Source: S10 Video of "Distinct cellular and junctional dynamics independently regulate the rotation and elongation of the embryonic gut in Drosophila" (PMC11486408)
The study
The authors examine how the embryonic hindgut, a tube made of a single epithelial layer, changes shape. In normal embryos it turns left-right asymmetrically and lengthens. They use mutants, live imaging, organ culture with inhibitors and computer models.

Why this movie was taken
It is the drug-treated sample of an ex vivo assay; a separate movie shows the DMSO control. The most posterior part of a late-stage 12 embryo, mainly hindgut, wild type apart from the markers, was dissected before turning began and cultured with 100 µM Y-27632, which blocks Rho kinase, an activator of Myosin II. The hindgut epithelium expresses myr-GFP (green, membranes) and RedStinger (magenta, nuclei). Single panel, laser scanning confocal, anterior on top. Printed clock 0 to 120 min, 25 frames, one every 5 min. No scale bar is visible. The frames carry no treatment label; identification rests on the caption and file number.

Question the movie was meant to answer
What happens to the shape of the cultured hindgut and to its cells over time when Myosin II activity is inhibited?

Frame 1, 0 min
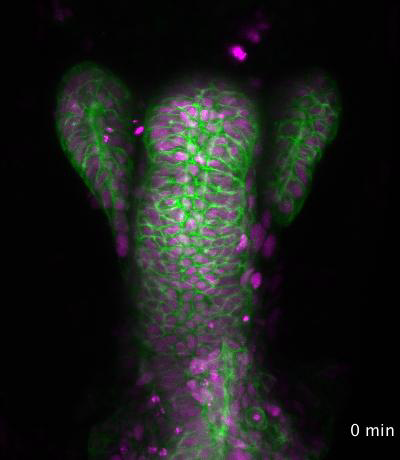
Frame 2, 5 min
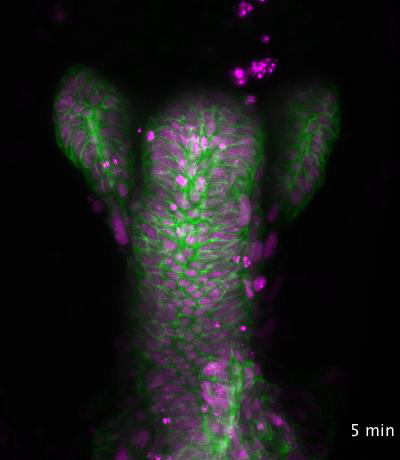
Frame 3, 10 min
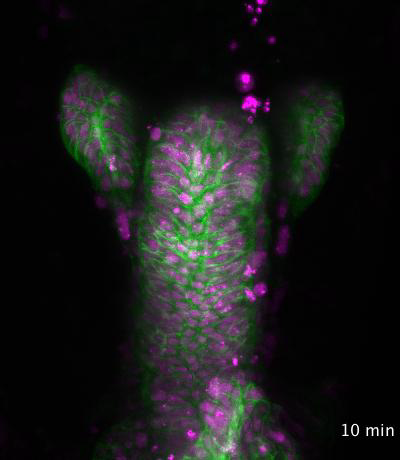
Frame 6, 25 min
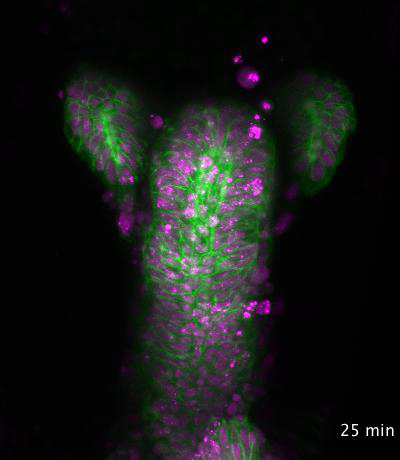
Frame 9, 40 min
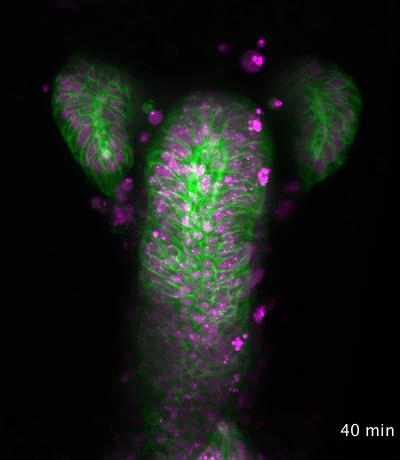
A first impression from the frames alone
The hindgut stays straight and columnar for two hours: turning is lost while sheet integrity is kept. Frames: the tube starts and ends straight, with similar width, tall flank cells and continuous myr-GFP outlines. There is no sideways hook, collapse or gap. Earlier notes record that the companion DMSO explant hooks to one side in the same time. Inference: Rho kinase/Myosin II activity is needed for chiral remodelling but not for adhesion or cell height over this period. It is striking that cell height and width barely change while turning is absent, because losing tension might also be expected to slacken columnar cells. Limits: one explant, possible off-target inhibition at 100 µM, and no Myosin readout.

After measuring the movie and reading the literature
Drug that blocks Myosin II stops gut turning
A single fly hindgut treated with a Rho kinase inhibitor stays straight for two hours while an untreated one bends into a hook, and its flank cells still look tall; the paper itself already reports and measures the lost turning.

The first reader saw a hindgut tube that stays straight, keeps its width and keeps tall flank cells during two hours in a Rho kinase inhibitor. The straightness holds; the constant height cannot be shown.

Traced by one method, the treated tube deviates sideways by 6 px at the start and no more than 15 px later. The DMSO explant goes from 19 to 46 px and the living wild-type embryo from 13 to about 90 px. The method therefore finds turning when it is there. Columns of tracked nuclei keep their direction under the drug but swing from about 3 to 17-24 degrees in DMSO. The treated tracking movie is the same explant as this one, so this is one treated explant seen twice. The replication is the paper's own: eight or nine treated explants for rotation and elongation, six for intercalation.

Width stays within about 10%, outlines remain traceable and no gap opens. Flank height is less certain. My estimate is steady on the right and falls 17-24% on the left. The same test on the DMSO explant is erratic, and the view shifts in depth over the first 15-20 min, when the tip recedes. The nuclear columns also look 7-13% shorter, mostly in the first 15 min, probably because the tube leans or settles (inference). What can be said is that the cells remain visibly columnar.

The best explanation is the authors': Rho kinase activity, probably through Myosin II tension at junctions, is needed for sliding and intercalation. The movie shows the loss of turning, not its cause. Genetic support is mixed: zip homozygotes turn normally, and the other Myosin II genotypes show laterality defects in a minority, some of them reversed. Other targets at 100 uM are not excluded, and the drug was dissolved in water while the control is DMSO. Poor health is unlikely: the sheet stays organised, and the DMSO explant carries more debris yet turns.

The reader's second inference, that this activity is not needed for adhesion or height, is untested: no junction marker, no z-stack, unknown completeness of inhibition. Nor would it be surprising, since acutely inhibited mesoderm cells partly return to columnar form (different tissue and method).

So the loss of turning is the paper's own headline result. The retained columnar sheet is visible in its Fig 5E stills but was not found measured (S3 Fig has no treated explants). It is an ordinary supporting detail, of low interest without three-dimensional measurements.

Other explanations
1. Unhealthy explant. For: mean red falls and puncta rise early. Against: no collapse, outlines stay traceable and GFP does not fade; DMSO has more loose debris and more late puncta yet turns. Viability untested. About 0.07.
2. Mounting or attachment prevented turning. For: tip and focus shift in the first 15-20 min. Against: the paper's groups separate. The nuclear columns are the same explant, so they do not count as independent evidence. About 0.05.
3. A target other than Rho kinase at 100 uM. For: high dose (established knowledge), weak and partly reversed genetic phenotypes. Against: DN-zip and sqh do disturb laterality. About 0.2.
4. Turning happens in depth and is missed in 2D. For: projected column length drops 7-13% and the tip recedes. Against: no left-right slant. About 0.05.
5. Constant cell height is only apparent. For: left side -17 to -24%, right side unchanged, focal level moves. Against: the metric is also erratic in DMSO. About 0.35 for a modest real change.

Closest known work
PMC11486408 (opened): the same movie and the same conclusion on lost turning and elongation, with groups. Left over: only that the sheet stays columnar, visible in Fig 5E but not measured.
PMC5997448 (opened, passages): same tissue; chiral cell sliding, no clear Myosin II bias; no Y-27632 hits in the passages returned.
PMC8896829 (opened, passages): acute actomyosin inhibition in Drosophila mesoderm; constricting cells shorten and partly restore columnar form, ectodermal shape changes are moderate. Same: columnar form survives inhibition. Differs: tissue, stage, method, minutes not hours.
PMC4682055 (abstract only): Myosin II needed for genital rotation.
PMC4510849 (abstract only): ROCK inhibition in mouse neural tube disturbs adherens junctions, a contrast to the sheet here.

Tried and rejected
- S12 as an independent repeat: rejected, it is the same explant as S10.
- Flank height in DMSO as a control: run, but erratic once the tube hooks, so no drug-versus-control height comparison is claimed.
- Drug-specific lumen widening: the thresholded apical band widened from about 26 to 38 px but peak separation was similar to DMSO. Not supported.
- Drug-specific nuclear damage from puncta: DMSO counts rise higher. Not supported.
- True shortening under the drug: 7-13% in projection, mostly as the tip moves and refocuses; the paper plots elongation at about 1.0-1.06. Probably leaning or settling, unproven.
- Whole-mask segmentation merged side lobes with the tube; replaced. One failed edge at frame 5 in a check not used.

